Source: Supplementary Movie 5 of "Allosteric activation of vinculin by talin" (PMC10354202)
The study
The authors combine simulations, single-molecule force measurements, actin assays with purified proteins and live-cell experiments to study how vinculin, a focal adhesion protein, interacts with talin and actin. They designed two vinculin mutants with charged residues changed to alanine at the contact between vinculin's head and tail: 4M (four changes) and 5M (the same four plus E986A).

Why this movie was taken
It belongs to a series comparing vinculin variants at different amounts of VBS1, a vinculin-binding talin fragment. No cells are present. Purified rabbit muscle actin (0.6 µM, 20% labelled with Alexa-647, shown in cyan) polymerises in a passivated flow chamber, filmed by TIRF microscopy, which shows fluorescence near the glass. Vinculin and VBS1 are not labelled. Three panels, left to right: wild type (WT), V4M and (V5M), each with 350 nM human full-length vinculin. WT and V4M have 4 µM VBS1; V5M has 2 µM. The clock runs from 00:00 to 14:55, apparently min:s (about 5 s per frame; the methods state 15 s). Imaging started about 2 min after injection. Scale bar length not stated for the movie.

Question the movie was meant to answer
How do actin filaments grow and arrange themselves over time with each vinculin variant, and do the three conditions differ?

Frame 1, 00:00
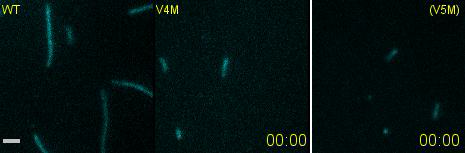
Actin monomers are assembling into filaments here, with vinculin and the talin fragment VBS1 present but unlabelled, so their action must be read from actin alone. Filaments elongate mainly at their fast barbed ends once a small nucleus has formed. In other work, full-length vinculin is autoinhibited: its head holds its tail and masks the actin-binding surface. VBS1 binding to the head weakens that grip, and the freed tail can bind filament sides and bundle them. In an earlier single-filament study, VBS1-activated wild-type vinculin bundled actin without changing barbed-end growth (PMC7682986). The alanine changes in V4M and V5M should loosen the head-tail contact, so less VBS1 might be needed to expose the tail; V5M is tested with half as much.

About 2 min after injection, polymerisation is under way in all three chambers. With WT, actin already forms several long, separate, gently curved filaments, some leaving the field. With V4M and V5M there are only a few short rods and spots, the faintest probably a new seed or a small aggregate. None shows obvious bundling. The mutants' shorter actin could come from later nucleation, different start times or chance in small fields; tail-inhibited elongation is possible but less likely given that earlier result. Growth rates over the coming minutes will help separate these.

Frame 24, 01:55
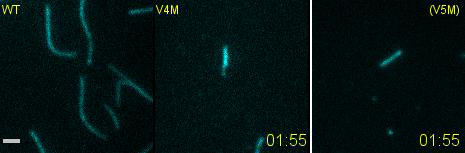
The mutants have begun to bundle actin, while WT filaments stay independent. With V4M, a short mobile filament drifts up to the central one, and by 01:10 the two form a single rod that is longer and carries twice the fluorescence, with a dimmer tail, as expected for two staggered filaments lying side by side; it stays joined. With V5M, a second filament arrives at 01:35, touches the resident one, and by 01:55 the resident is twice as bright and the visitor is gone. Probably the exposed tails crosslink filament sides, V5M with half the VBS1; a shift toward the glass could brighten a filament, but would not explain clean doubling together with a lost partner.

WT filaments lengthen, bend and swing freely. A short one touches a long one on and off until 00:40 and then leaves, so meeting is not enough for capture.

Before pairing, the V4M and V5M filaments lengthen by roughly 0.3–0.45 scale-bar lengths per minute, and the long WT filament at a similar pace, which argues against slowed elongation with the mutants; later starts may explain their shorter actin.

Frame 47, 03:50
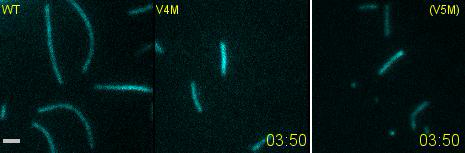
Wild-type vinculin is now bundling too, so my statement that WT filaments stay independent holds only for the first two minutes. A short filament touching the long one at the field edge is gone at 02:00, and the long one is brighter along its middle. A second lies alongside repeatedly from 02:20 to 02:50 and disappears at 02:55, when the rod brightens again to about twice its starting level. Two gains, each with the loss of a partner, fit VBS1-activated WT vinculin crosslinking neighbours better than settling closer to the glass. The other WT filaments keep bending and lengthening singly; two meet end to end around 02:35–02:45 and at 03:00, then part without joining.

With V4M, the rod's dim tail fills in by 03:50 and its total fluorescence rises by about a third with little gain in length. The rise is gradual, with no step that would mark a third partner, so one filament probably grew along the other and extended their overlap. The V5M rod lengthens slightly at steady brightness. Around both, short mobile filaments keep arriving and appear longer over time, so polymerisation continues. None clearly joins the rods, which suggests capture is still limited by encounters.

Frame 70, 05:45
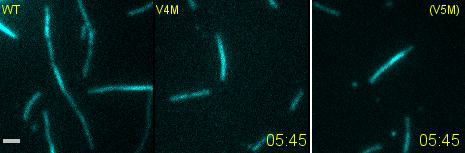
WT vinculin now shows bundling as it happens, and the first contacts flicker. The free end of the long central filament and the tip of its neighbour touch by 04:55 but are apart at 05:10. By 05:15 they run as one line, open into a fork at 05:25, close by 05:30 and stay closed through 05:45, brightest along the overlap. Probably a few tail-mediated links hold the filaments while thermal bending brings more of their sides within reach, each link making the next easier. A short filament meets the central filament's upper part at an angle at 05:30; by 05:35 it lies flat along it and doubles the brightness there. Zipping within one 5 s frame agrees with the fast zippering reported for VBS1-activated vinculin (PMC7682986). A lower pair that touches from 03:55 is apart by 04:30, so contact alone still does not ensure capture. A bright, ready-made bundle has entered the field.

V5M gains partners too. A filament whose end meets the rod at 04:15 is gone at 04:20, and the rod's core brightens from about two to three filament equivalents. At 04:45 a dimmer tip of single-filament brightness appears within one frame, too fast for growth, so another short filament probably joined with a small overlap. V4M's rod and its separate neighbour both lengthen, so bundling does not stop elongation.

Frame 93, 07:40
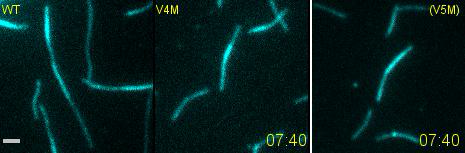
Bundling turns out to be reversible before it becomes stable. The wild-type fork that was closed at 05:45 reopens at 05:55, spreads wide through 06:35, closes at 06:40 and stays merged through 07:40. Probably the first few vinculin-tail links detach under thermal bending, and the pair holds only once enough links share the load. Higher on the same filament, another short one splays against the paired segment at 05:55–06:10, and the segment is brighter again by 06:15.

V4M now shows the same process on its central rod. A short filament is beside its top at 07:15, lies splayed against it at 07:20, and by 07:25 has closed into a brighter middle segment. A second V4M pair meets at 06:35 and forms one partly brightened rod by 07:00; the central rod's tip touches this neighbour at 06:35 and 07:05 but lets go.

The V5M rod lengthens modestly without clearly gaining a partner, though filaments touch it at 06:15–06:45. Nearby, a V5M filament settles over a stationary bright spot by 06:25 and stays, perhaps held at the surface there. Another meets its end at 07:00 and 07:20 but is apart by 07:25, perhaps because so little side surface was in contact. A growing WT filament reaches the horizontal bundle's end by 07:20, lets go at 07:35 and touches it again at 07:40. These few encounters do not rank the variants.

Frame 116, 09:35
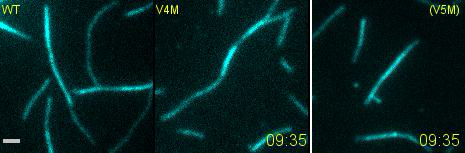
V4M and V5M vinculin are both joining filaments near their ends, turning separate filaments into longer composites. V4M's upper pair links to the central rod by 07:55, after a touch at 07:45 that failed. The lower filament hovers at the rod's other end, touching at 08:25, then forms a continuous line with it from 08:50 that still holds at 09:35. Bright segments alternate with dim ones, as expected if staggered filaments are crosslinked where they overlap; true end-to-end annealing should leave brightness unchanged. The composite therefore lengthens much faster than polymerisation alone would allow. Its upper end stays splayed, so zipping there is incomplete. With V5M, the filament over the stationary spot gains a mobile partner at 07:55: its free arm lengthens abruptly and the overlap becomes about twice as bright, lasting through 09:35.

With WT, the filament touching the horizontal bundle keeps close contact while the bundle's tip extends past it and reaches the central bundle by 09:15. The central bundle's bright section also extends downward, probably as one filament grows along its partner. The lower-left pair touches and parts repeatedly.

The main V5M rod lengthens modestly. Filaments touching it at 08:25 and 08:55 depart, while a short one projects from its lower end at 09:35, too recent to call captured.

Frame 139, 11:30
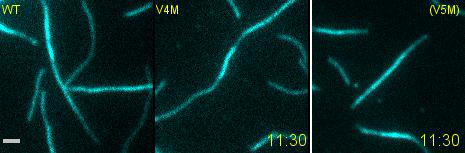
V5M keeps capturing partners, although it has half the VBS1. Two mobile filaments lie staggered and nearly parallel at 10:15 and form one line by 10:20; a bright core and dimmer end persist through 11:30, as expected for overlapping filaments held by vinculin tails. The short filament projecting from the main rod is off it by 09:40. A similar one, perhaps the same, stands on the lower bundle at 09:50; by 09:55 it is gone and that bundle is clearly brighter there, a gain that lasts to 11:30. The main rod lengthens steadily without a sudden jump, which fits continued subunit addition.

With WT, the curved filament's end reaches the junction of the horizontal and central bundles by 09:55 and stays there at 11:30. Links probably hold it. The two bundles stay splayed at their steep junction, although VBS1-activated vinculin has zipped filaments from angles above 60° in other work (PMC7682986). The lower-left WT pair touches repeatedly but is apart at 11:30.

V4M's splayed upper filament lies flat along the arm at 09:50, splays again at 09:55 and floats free by 10:05, so even side-by-side alignment can fail. The composite persists while several short neighbours approach without clear capture. All three variants therefore bundle growing actin; these fields do not establish a ranking.

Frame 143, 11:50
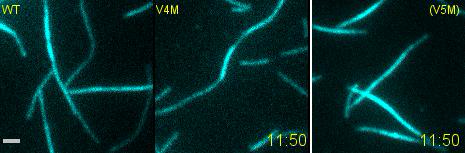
Bundles already assembled in solution now supply V5M's growth in mass. A bright, curved bundle appears across the lower part of the main rod at 11:45 and by 11:50 has straightened, reaching the lower pair. Its sudden appearance rules out local polymerisation; it probably drifted into the thin illuminated layer, and its brightness suggests several filaments. It crosses the rod steeply, so any vinculin-tail links would be few, and it is too early to call it captured. The short filament beside the rod swings to lie almost parallel at 11:40 and overlaps the newcomer by 11:45, without zipping along the rod. Another bright filament or bundle meets the upper one by 11:40, leaving a fork still open at 11:50.

With WT, the short lower-left filament reaches the central bundle by 11:50 while touching its partner, a possible bridge. The upper-left filament touches the central bundle at 11:35 but withdraws. V4M's composite bends without breaking as short neighbours move freely, so its existing links hold without new capture.

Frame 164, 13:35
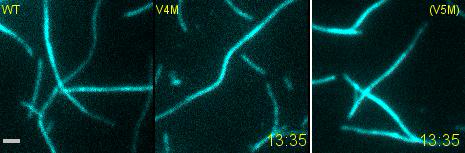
V5M vinculin now holds one bundle in bent register with another. The upper fork, which I left open, separates by 12:45; the free bundle's tip curls at 13:20 while still apart, straightens by 13:30, and at 13:35 lies along its neighbour, leaving a brighter overlap and a sharp bend. Thermal motion probably supplies the bend, and many tail links together then repay the energy cost of keeping stiff actin bent. The newcomer across the main rod stays at its crossing and at the lower pair's end throughout, so it is probably held despite the steep angles. The short filament beside the rod meets its tip at 12:25–12:40, swings clear at 12:50–13:25 and is nearly closed again at 13:35, another reversible zip.

V4M makes a capture after a long, steep contact: a short filament crosses the lower arm from 12:30 to 13:05, then by 13:10 lies along it and leaves that stretch brighter. A filament aligned along the central segment at 12:25 is gone by 12:30, and a side contact that comes and goes from 13:00 to 13:25 fails. The lower arm had folded sharply at 12:10 yet straightened, apparently unbroken.

WT's proposed bridge parts by 11:55. The same short filament gains a partner along its lower half by 12:10, which splays from 12:35 and ends up crossing it by 12:55. The longer lower-left filament touches the central junction at 12:50 and again by 13:20, and remains at 13:35, a multi-filament node.

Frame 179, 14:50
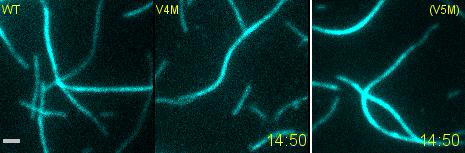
V5M vinculin closes two bundle tips into a loop. The free lower end of the main rod and the left end of the lower pair, apart at 13:35, meet at 13:40 with a short stub still projecting, and by 13:45 form a bright, smoothly curved arm; the loop holds through 14:50. Probably the tips overlapped and enough tail links formed to hold the actin bent, with the crossing and lower vertex anchoring it. In other work, VBS1-activated WT vinculin also made strongly curved bundles and closed loops (PMC7682986). The sharp bend in the upper V5M bundle relaxes into a smooth arc by 13:40, as if the overlap zipped further and spread the strain. A bundle end touching the newcomer's tip at 14:10 has detached by 14:15.

V4M's composite persists, but a filament meeting its upper arm at 14:00 parts at 14:10 and touches again from 14:15, on and off; strands alongside it at 14:10 leave.

With WT, the lower-left filament has pulled off the central junction by 14:15 and may touch it again by 14:50, so my multi-filament node was less stable than I implied. The upper-left filament's tip repeatedly meets the short lower-left filament from 14:15 to 14:45 but is apart at 14:50. The main bundles stay joined. All three variants make lasting bundles, without a clear ranking here.

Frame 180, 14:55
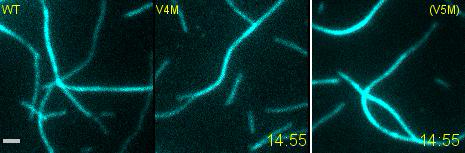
Thermal motion keeps testing the weakly linked ends while the main bundles hold. With WT, the upper-left filament swings until its dim tip again meets the top of the short lower-left filament, and the two form a continuous but sharply kinked line. The kink suggests a tip contact rather than a zipped overlap; similar contacts over the past minute let go, so this one need not last. The neighbouring lower-left filament leans back onto the strand from the central junction, so it again touches that node.

With V4M, the composite's lower arm splays into two ends, as it briefly did at 14:40. It therefore probably contains staggered filaments with few vinculin-tail links near the tip, which fits the capture I described at 13:10, although a filament crossing there could look similar. The filament on the upper arm still touches it, but farther along.

V5M's loop is unchanged, so its links are holding the bent actin. The movie ends with lasting bundles in all three chambers, but filament starting numbers and VBS1 dose differ, so it does not rank the variants.

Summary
Actin monomers polymerise into filaments, and thermal motion brings filaments into contact. Some contacts last and become bundles, probably because VBS1 releases vinculin's head-tail grip and the exposed tails crosslink filament sides. Vinculin is unlabelled, so this step is inferred.

At 00:00 WT already has several long filaments, while the mutants have only short rods and spots. Lasting pairs appear by 01:10 with V4M, 01:55 with V5M and about 02:00 with WT, with V4M and V5M signal doubling as a partner vanishes. Filaments and rods keep lengthening, so bundling does not stop elongation. Early contacts often fail or reopen: the WT fork closes at 05:30, reopens at 05:55 and merges from 06:40. V5M's rod gains a third filament at 04:20, and its lower filament gains partners at 07:55 and 09:55. V4M joins staggered filaments into a long composite by 08:50. WT bundles meet at a junction from 09:15. In V5M, a bright bundle arrives at 11:45 and two tips close into a loop by 13:45. Main bundles persist to 14:55, while weakly linked ends still move.

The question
The movie answers this partly. In all three conditions, actin grows from separate filaments into longer, brighter, joined structures (00:00, 05:45, 09:35, 14:55). WT ends as a branched junction, V4M as one long composite with a splayed arm, and V5M as a bright loop. Measured against single filaments in the same field, the thickest V5M bundles hold at least four filament equivalents (the signal saturates), against roughly two to four in WT and V4M. V5M does this with half the VBS1, which agrees with easier activation. However, these are single small fields, some bundles drifted in ready-made, and the V5M panel is the same recording shown in the series' 2 µM VBS1 movie, so it is not a separate repeat. Where tracked, filaments lengthened at broadly similar rates, so elongation does not explain the difference. In the series' actin-alone movie, filaments cross and briefly line up but keep separating, which supports vinculin as the cause of lasting bundles. V5M at 500 nM also makes lasting bundles there without VBS1, so VBS1 is not strictly required for it.

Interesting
1. Zipping is reversible before it lasts (WT 05:30–06:40; V5M 12:25–13:35), and a V4M filament lay flat along an arm at 09:50 yet left by 10:05. Stability may require a minimum number of tail links. I am confident of the reopening, less so of the cause. Labelled vinculin, counted in overlaps while its concentration is varied, would test this.

2. Bundles stay joined at steep angles (WT junction from 09:15; V5M crossing from 11:45). Vinculin may hold crossings as well as parallel sides, or filaments may be trapped near the glass. A WT T-shaped junction also lasts for minutes without VBS1 in a companion movie, so trapping or weak basal binding is possible. Pulling crossings apart with optical tweezers, with and without VBS1, would separate these ideas.

3. V5M bundle tips close into a bent loop that lasts (13:45–14:55). Overlap binding may repay actin's bending cost, or crowding agents, if present, could help; VBS1-activated WT vinculin has made curved bundles and loops elsewhere (PMC7682986). The loop is clear; its energetics are a guess. Vinculin-free controls in the same buffer, loop counts across many fields and filament severing to see whether the arc springs open would test this.

